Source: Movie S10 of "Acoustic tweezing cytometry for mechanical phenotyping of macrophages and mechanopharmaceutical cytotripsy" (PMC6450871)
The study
The authors attach gas-filled lipid microbubbles (MBs) to integrins on cultured mouse peritoneal macrophages through RGD peptide and push the bubbles with ultrasound (US). They compare untreated cells with cells given soluble clofazimine (CFZ, an antibiotic), crystal-like CFZ inclusions or other treatments.

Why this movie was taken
It belongs to a set using longer, stronger pulses than those used to measure cell mechanics, on cells with different treatments, with or without an MB. Here the macrophage was treated with soluble CFZ (5 µM, overnight, then washed) and has an MB attached; no CFZ crystals were added. Single bright-field panel, no fluorescence; the blue arrow labels the MB. The stated protocol is ten 500 ms pulses, one per second, 0.07 MPa, 1.25 MHz, from a transducer tilted 45°. The printed clock runs from -1 s to 9.8 s (109 frames, about 0.1 s apart if evenly spaced), and a label gives the US state. Scale bar 10 µm.

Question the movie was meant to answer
How, if at all, do the MB and the soluble-CFZ-treated macrophage respond to the pulses?

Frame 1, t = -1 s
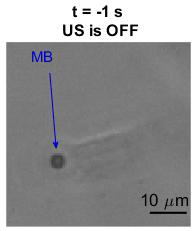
A mouse peritoneal macrophage, treated overnight with soluble clofazimine, lies spread and thin on the dish with a gas microbubble held at one end. The bubble's RGD peptide binds integrins, the transmembrane receptors that normally grip matrix and, through adaptors such as talin and vinculin, couple to cortical actin. Ultrasound pushes on the compressible gas far more strongly than on the nearly water-like cytoplasm, so each pulse should load that integrin-actin linkage. How far the bubble moves, and whether it springs back, creeps or breaks free, will depend on the bonds, the cortex and the membrane beneath. At this higher dose the cell itself might also retract, or the bubble might shrink or be lost.

For now the system is at rest, with ultrasound off. The bubble is a single, round, intact sphere about 4 µm across, dark because gas refracts light so differently from water. It sits beside the macrophage's tapering end, where one margin shows as a bright ridge and the body as faint, granular texture; the remaining outline is too low in contrast to trace. One still frame cannot prove attachment, so the coming pulses will also test that. No clofazimine effect can be read without an untreated cell.

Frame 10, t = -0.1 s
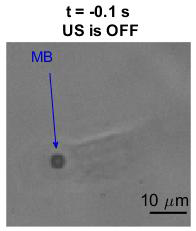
The macrophage and its bubble stay at rest through the last 0.9 s before ultrasound, which gives a clean baseline. The bubble keeps its place, size and sharpness. A free gas sphere of about 4 µm in water should rise at several micrometres per second and jitter visibly by Brownian motion, so its stillness strengthens the case that something is holding it. The likely anchor is the RGD-integrin linkage, though sticking to the dish beside the cell's thin edge would look the same until force is applied.

The macrophage's bright margin and granular body also hold still. That says little about how active the cell is, because macrophage edges generally move micrometres per minute, too slowly to see here. It does mean that any displacement in step with the pulses can be attributed to the ultrasound rather than to drift or crawling.

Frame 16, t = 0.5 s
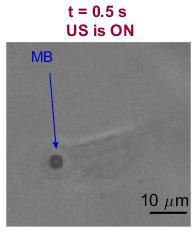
The first pulse shifts the bubble, and its anchorage holds. With ultrasound on, the bubble moves about 0.5 µm, mainly outward from the macrophage's body and slightly sideways, while nearby specks on the dish stay put, so this is not stage drift. About 0.2 µm comes in the first 0.1 s, 0.3 µm by 0.2 s and 0.4 µm by 0.3 s, and then the bubble stalls. An unattached bubble should keep travelling under sustained force, so this levelling off means something is resisting, which makes simple free floating unlikely.

A decelerating curve like this is what a viscoelastic link gives: RGD-bound integrins pull on membrane and cortical actin, which probably stretch and flow until elastic tension balances the push. A bubble rocking on a sticky patch of dish could look similar. Whether it springs back when the pulse ends will separate elastic stretch from lasting creep or bond slippage.

The bubble's outline is about 0.1 µm narrower, which could be a slight loss of gas or a change in its height; the macrophage's bright margin shows no retraction.

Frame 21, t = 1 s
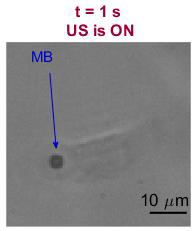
The bubble's anchorage survives the first pulse, and the bubble springs back part of the way once the push ends. It returns about 0.1 µm toward the macrophage within 0.1 s of ultrasound stopping and then creeps back only slightly more, so it is still about 0.35 µm out at 1 s, when the second pulse is just starting. About a quarter of the shift is recovered and three quarters is kept.

That mixture is the signature of a viscoelastic link: an elastic part recoils at once, while the rest stays because crosslinks in cortical actin unbind and filaments slide under load. Integrin-bound microbubbles on stem cells also retract only partly after each pulse, so their resting position drifts (PMC6113316). Some RGD-integrin bonds slipping and rebinding, or the bubble rolling to a new contact, could also explain the kept part. Repeated pulses should show whether the displacement accumulates.

The bubble remains intact, and the macrophage's margin shows no retraction.

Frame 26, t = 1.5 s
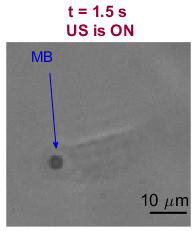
The macrophage-bubble linkage holds through a second pulse and gives mainly what it had just taken back. With ultrasound on from 1 to 1.5 s, the bubble moves about 0.15 to 0.2 µm farther out, most of it within the first 0.1 s, and ends only about 0.05 µm beyond where the first pulse left it.

The displacement is therefore not building up by equal steps, as it might if integrin bonds slipped similarly under each pulse. Most of this movement repeats the elastic recoil of the gap in reverse. One likely reading is that the first pull took up slack in the membrane and cortex, leaving a tauter actin network with a small, quick elastic response. Active strengthening, with talin unfolding and recruiting vinculin, is possible but usually builds over seconds or longer in other cells. A bubble settled into a new contact on the cell or dish would also fit.

The bubble stays intact, and the macrophage's margin shows no retraction.

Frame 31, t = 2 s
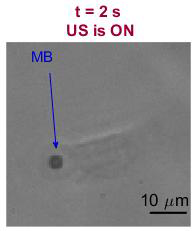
The macrophage-bubble linkage gives no net recoil after the second pulse. Through the ultrasound-off gap from 1.6 to 1.9 s, the bubble settles back slightly sideways but stays about 0.5 µm out, and it is at essentially the same distance at 2 s, when the third pulse is just starting. Its largest shift in the gap is about 0.06 µm.

This differs from the first gap, when about a quarter of the shift was recovered, and leaves the bubble's resting position about 0.15 µm farther from the macrophage than before the second pulse. A resting position that ratchets outward fits cortical actin that has crept, or integrin bonds that have re-formed at a new place. A bubble resettled on the dish would do the same; position alone can't separate them.

The bubble keeps its size over this interval, and the macrophage's bright margin stays in place. Slight changes in the faint granular texture are too close to image noise to count as a cell response.

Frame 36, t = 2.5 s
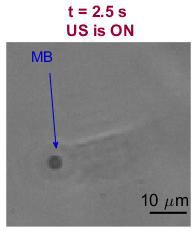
The macrophage-bubble linkage gives again under the third pulse but holds. With ultrasound on from 2 to 2.5 s, the bubble's centre shifts about 0.25 µm outward from the cell body. Most of this happens in the first 0.1 s, and then the bubble nearly stalls although the push continues, ending almost 0.8 µm from where it started the movie.

The fast start and plateau again suggest a viscoelastic restraint, probably integrin-anchored membrane and cortical actin, reaching a new balance with the force. Since there was no net recoil in the last gap, this step adds to the earlier shift. That favours slow creep or limited bond slippage over a fully tightened tether, and it weakens my earlier suggestion that the first pull had taken up most of the slack. The next gap will show whether the step is retained.

The bubble's outline is slightly narrower again, by about 0.1 µm, so a small loss of gas or change of height is possible. The macrophage's bright margin shows no retraction.

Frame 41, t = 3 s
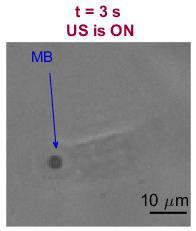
The macrophage-bubble linkage recoils partly after the third pulse. The bubble returns about 0.07 µm toward the cell within 0.1 s of ultrasound stopping, then drifts back a little more, and is about 0.1 µm closer at 3 s, as the fourth pulse is just starting. Some 40% of the third step is recovered and the rest is kept.

The recoil begins as the push ends and has the fast-then-slow course seen after the first pulse, so an elastic element is probably being stretched and released each time. The kept part means the same restraint also dissipates load, probably through cortical actin creep or limited integrin-bond slippage. In stem cells loaded this way, partial retraction likewise leaves an unrecovered deformation that grows with further pulses (PMC10590420). A bubble rocking on its contact and inching to new ones on the dish would look similar.

The bubble keeps its size through the gap, and the macrophage's margin stays in place.

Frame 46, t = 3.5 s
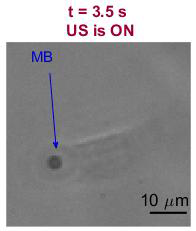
The macrophage-bubble linkage yields under the fourth pulse, then holds against it. The bubble shifts almost 0.2 µm farther from the cell body, about 0.13 µm of it within the first 0.1 s, and keeps that position through 3.5 s while ultrasound stays on.

More than half of this step repeats the recoil of the last gap in reverse, and the bubble ends only about 0.07 µm beyond the third pulse's peak. A quick step followed by a stall looks more like a small, fast stretch, or a bubble rocking on its anchor, than steady flow of cortical actin, which should keep carrying the bubble outward under constant force. Each pulse therefore seems to combine a reversible stretch of membrane and cortex with a smaller increment that stays.

The bubble's outline hardly changes during this pulse, and the macrophage's bright margin shows no retraction after four pulses.

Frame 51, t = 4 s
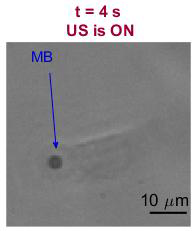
The macrophage-bubble linkage recoils promptly when the fourth pulse ends. The bubble moves about 0.1 µm back toward the cell body within 0.1 s of ultrasound stopping and eases back a further 0.05 µm by 4 s, as the fifth pulse is just starting. That returns almost all of the fourth step.

So this pulse was nearly reversible, unlike the first and third, which left lasting shifts. The simplest reading is elastic tension in membrane and cortical actin, or in the integrin-adaptor linkage itself, released as the load disappears, with the slow tail reflecting viscous drag within the cortex. A bubble rocking back on its anchor would also fit. Little new creep or bond slippage is needed here, although the shift from earlier pulses, about 0.7 µm, is still there.

The bubble stays intact, and the macrophage's bright margin shows no retraction.

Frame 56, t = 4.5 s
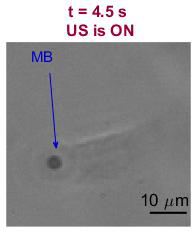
The macrophage-bubble linkage gives under the fifth pulse by more than it had just recovered. The bubble's centre shifts almost 0.2 µm away from the cell body within the first 0.1 s of ultrasound and creeps another 0.1 µm by 4.5 s, reaching almost 1 µm from its original place.

The quick step largely undoes the recoil of the last gap, as elastic membrane and cortical actin would if loaded again. The slower advance carries the bubble about 0.1 µm past the fourth pulse's peak, so the restraint is also flowing: crosslinks in the cortex may be giving way under load, or a few RGD-integrin bonds may be slipping and re-forming. A bubble rocking on its contact explains the quick part more easily than the slow part.

The bubble shows no expansion of its gas, and it is still held after five pulses. The macrophage's bright margin shows no retraction.

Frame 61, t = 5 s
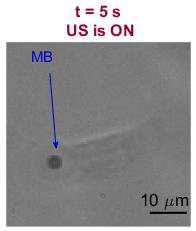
The macrophage-bubble linkage recoils again when the fifth pulse ends. The bubble moves back about 0.07 µm within 0.1 s and is about 0.1 µm closer to the cell body at 5 s, as the sixth pulse is just starting. That is less than half of the fifth step, so the resting position has moved outward by about 0.15 µm since the previous gap.

The link thus behaves as before: a fast elastic part returns as soon as the load is gone, and a slower, dissipative part stays. Rearranged cortical actin or integrin bonds re-formed farther out could hold the bubble there. Recovery slower than half a second, or a bubble resettled on the dish, would look the same.

The bubble keeps its size through the gap, and the macrophage's bright margin shows no retraction. The granular texture of its body looks somewhat clearer at 5 s, but image noise could explain that without any cell response.

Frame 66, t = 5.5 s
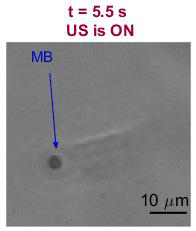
The macrophage-bubble linkage gives quickly under the sixth pulse, and then the bubble turns back while the push is still on. It steps about 0.13 µm outward within the first 0.1 s, reaching almost 1 µm from its original place, but from about 5.2 s it drifts back toward the cell body and by 5.5 s has lost the whole step.

The onset step shows that the ultrasound still loads the link and that it still stretches. Turning back under a push that should be constant is new, and passive creep or bond slippage would go the other way. Either the force on the bubble is falling, for example because its gas or its orientation to the beam has changed, or the restraint is pulling harder. Slow tightening of the cortex, or active pulling by actomyosin, is possible, but nothing here reports either.

The bubble's outline has changed little during this pulse, and the macrophage's margin shows no retraction.

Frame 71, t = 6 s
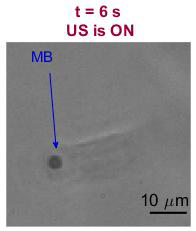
The macrophage-bubble linkage keeps drawing the bubble slowly back after the sixth pulse. Through the ultrasound-off gap from 5.6 to 5.9 s, and at 6 s as the seventh pulse is just starting, the bubble moves a further 0.07 µm or so toward the cell body, without the sharp jump that marked the end of earlier pulses. It now rests about 0.8 µm out, slightly closer than before the pulse, the first time a load and release cycle has left it nearer the cell.

The earlier outward ratcheting has therefore stopped. Slow viscoelastic recovery of membrane and cortical actin would fit, if its time scale is about a second or longer and the latest pulse loaded the link less. A bubble settling on the dish could also drift like this.

The bubble remains intact, and the macrophage's bright margin shows no retraction. Its granular texture changes only within image noise, so there is no evidence of a contractile response.

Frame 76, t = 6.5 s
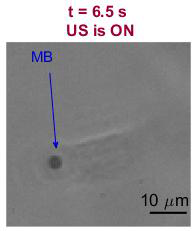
The macrophage-bubble linkage bears the seventh pulse with hardly any outward yielding. With ultrasound on from 6 to 6.5 s, the bubble moves outward by no more than about 0.02 µm at onset and then slips 0.03 to 0.05 µm toward the cell body, ending slightly under 0.8 µm out.

The quick step that opened each earlier pulse is missing for the first time. A stiffer anchorage, with membrane and cortex already taut or adhesion adaptors recruited, would reduce it. So would a weaker push: the bubble's outline is about 0.1 µm narrower than in the last gap, which could be gas loss, and a smaller bubble at this frequency should receive less force. Lipid-coated microbubbles do deflate under ultrasound in other work (PMC7832861). A change in the bubble's height could narrow the outline as well, so stiffening can't be concluded.

The macrophage's bright margin shows no retraction, so repeated loading has not triggered a visible contraction.

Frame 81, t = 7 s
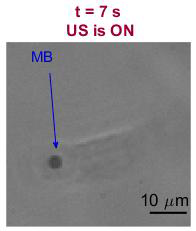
The macrophage-bubble linkage relaxes slightly after the seventh pulse. The bubble shifts about 0.05 µm back through the ultrasound-off gap from 6.6 to 6.9 s and at 7 s, as the eighth pulse is just starting. The clearest part is a small sideways return within 0.1 s of the push ending, so ultrasound was still deflecting the bubble even though it did not move farther out.

The link therefore keeps some elastic play, and the seventh pulse's lack of an outward step was not a complete loss of force or a rigid anchor. The bubble still rests about 0.7 µm from its original place, which fits cortical actin that has rearranged, or integrin bonds that have re-formed, with slow recovery on top. A bubble wedged against the dish could rock in the same way.

The bubble remains slightly smaller in outline than before the seventh pulse, and the macrophage's bright margin shows no retraction.

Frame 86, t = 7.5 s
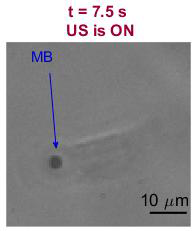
The bubble moves toward the macrophage, not away from it, as the eighth pulse begins. Within the first 0.1 s its centre shifts about 0.1 µm toward the cell body and about 0.1 µm sideways, and it holds there through 7.5 s. Its outer edge comes in by about 0.2 µm while the edge facing the cell moves much less, so its outline narrows by about 0.1 µm.

Narrowing around a side held at the cell would by itself draw the centre inward. Gas driven out of the bubble by ultrasound is therefore a good candidate, and with less gas the push should weaken, letting tension in the membrane and cortical actin win. A tilt or a change in the bubble's height could also narrow the outline. Stiffening of the anchorage alone would stop outward movement but would not reverse it at the instant the push starts.

The macrophage's bright margin stays in place, with no visible contraction after about 7.5 s of repeated loading.

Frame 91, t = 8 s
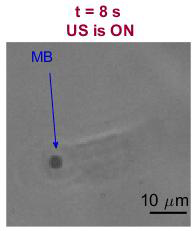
The macrophage-bubble linkage recoils a little after the eighth pulse. The bubble returns about 0.05 µm within 0.1 s of ultrasound stopping, mostly sideways, and eases back slightly more by 8 s, as the ninth pulse is just starting. It now rests about 0.6 µm from its original place, about 0.25 µm closer to the cell than at 5 s.

The small prompt return shows that ultrasound is still bending the link each time, while the resting position moves back toward the macrophage. Slow elastic recovery of membrane and cortical actin is now more plausible than a permanently rearranged anchorage, at least for part of the earlier shift. Less force on a slightly smaller bubble would let that recovery show. A bubble rocking on the dish still fits the prompt part.

The bubble's outline stays as narrow as during the pulse, and the macrophage's bright margin shows no retraction. The smoother texture of its body at 8 s is no larger than image noise.

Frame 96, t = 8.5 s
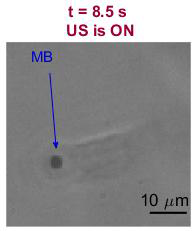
The bubble again shifts toward the macrophage as a pulse begins, and the linkage holds. Its centre moves about 0.1 µm toward the cell body within the first 0.1 s of the ninth pulse and stays there through 8.5 s. The outer edge comes in by about 0.2 µm while the edge facing the cell hardly moves, and the sideways deflection seen in earlier pulses is now absent.

An inward shift during a push is hard to explain as passive stretch of membrane and cortical actin, but it repeats what happened at the start of the eighth pulse. A bubble that loses some gas while held on its inner side would shift this way, and would then feel less force, leaving elastic tension to pull it in. A tilt or a change in height can't be excluded.

The macrophage's bright margin shows no retraction, so active pulling by the cell has no visible support.

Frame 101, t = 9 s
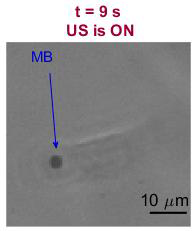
The macrophage-bubble linkage holds after the ninth pulse, and the bubble stays nearly where that pulse left it. Through the ultrasound-off gap from 8.6 to 8.9 s, and at 9 s as the tenth pulse is just starting, its centre stays within about 0.03 µm of its loaded position, slightly under 0.5 µm from its original place. The faint outer rim flickers from frame to frame, but the outline as a whole does not widen again.

The inward shift of the ninth pulse is therefore kept, which suits a lasting change in the bubble better than a reversible rock or tilt on its anchor. Gas loss remains the simplest candidate; a lasting change in height would also do. The lack of clear recoil suggests that little elastic stretch was stored, as expected if the push on the bubble has weakened, though a stiffer cortex would store little as well.

The macrophage's bright margin keeps its position, so no contraction is evident.

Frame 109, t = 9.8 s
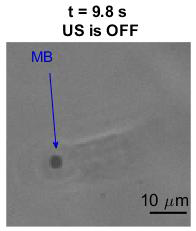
The macrophage-bubble linkage bears the tenth and last pulse with only a trace of yielding. The bubble moves about 0.05 µm outward while ultrasound is on from 9 to 9.5 s and slips back by about the same amount by 9.8 s, so its in-step response has shrunk to near the limit of what can be measured.

Over the series, the bubble ratcheted outward to almost 1 µm by 4.5 to 5.1 s, with partial recoil in most gaps, then moved back and ended about 0.5 µm from its start, still held. The early part fits a viscoelastic cortex and integrin linkage that stretches, recoils and creeps. The later return goes with an outline that has narrowed from about 4.1 to 3.6 µm, so probably less gas and less force, though a change in height could narrow it too. A bubble held partly by the dish remains possible.

The macrophage's bright margin shows no retraction after ten pulses, so no contractile response is visible within these ten seconds. Slower responses would be missed, and whether soluble clofazimine affects this behaviour needs matched untreated cells.

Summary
The macrophage's integrins should grip the RGD-coated bubble and link it through adaptors to cortical actin, so ultrasound pushing on the gas loads this connection. At rest, from -1 to -0.1 s, the bubble stayed still beside the cell's tapering end. The first pulse moved it about 0.5 µm, mainly outward, on a decelerating curve, and about a quarter of that was recovered by 1 s. Pulses two to five each gave a step of about 0.15 to 0.3 µm. Most gaps brought a prompt but partial recoil, so the resting position ratcheted outward. The bubble peaked at almost 1 µm between 4.5 and 5.1 s.

During the sixth pulse it turned back while the push was still on. The seventh brought almost no outward step, and the eighth and ninth began with shifts of about 0.1 µm toward the cell. The bubble ended about 0.5 µm from its start. Its outline narrowed in several steps, from about 4.1 to 3.6 µm. The rise fits a viscoelastic cortex with some creep or bond re-forming; the return probably reflects a weakening push on a smaller bubble together with slow elastic recovery. The cell's margin did not move over ten pulses.

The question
The movie answers this partly. The bubble responds in step with the pulses: it moves out within 0.1 s of ultrasound starting in pulses one to six, recoils partly in most gaps, and responds weakly by the tenth pulse, without detaching. Frames at -0.1, 0.5, 1, 4.5, 5.1, 5.5, 8.5 and 9.8 s show this best. The soluble-CFZ-treated macrophage shows no visible contraction: its bright margin stays in place from -1 to 9.8 s, as does a soluble-CFZ-treated cell pulsed without a bubble in a companion movie. Most of the cell outline is too faint to trace, so small or slow responses could be missed. In the companion movie of an untreated macrophage, the bubble moves about 2 µm in the first pulse, but that cell is rounded and its bubble sits differently, so one cell of each cannot show what soluble CFZ does. The movie also doesn't prove that the bubble's anchor is integrin rather than the dish.

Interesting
1. The bubble turns back at about 5.2 s, under a push that should be constant. Less gas and so less force is a plausible cause, but most of the narrowing comes after the turn, so slow tightening or active pulling by the cortex is not excluded. Confidence in the reversal is high, in its cause low. Actin or myosin inhibition, with bubble size tracked, would separate these.

2. The bubble's outline shrinks by about 12%, and the untreated cell's bubble narrows by a similar amount. Lipid-coated bubbles deflate under ultrasound in other work (PMC7832861), so gas loss is likely and could mimic a stiffening cell. But faint rings, already present before the pulses, become more distinct from about 5 s, so the bubble's height may also have changed. Confidence is moderate. Side-view imaging and a bubble-only control on RGD-binding glass would test it.

3. The bubble keeps part of each early step. Integrin-bound bubbles on stem cells behave alike, with a resting position about 0.6 µm out after seven pulses (PMC6113316). Yet on a soluble-CFZ-treated cell given one short pulse in a companion movie, the bubble returns fully, so the lasting shift may need longer or stronger loading. Confidence is moderate; varying pulse length on the same cell would test it.

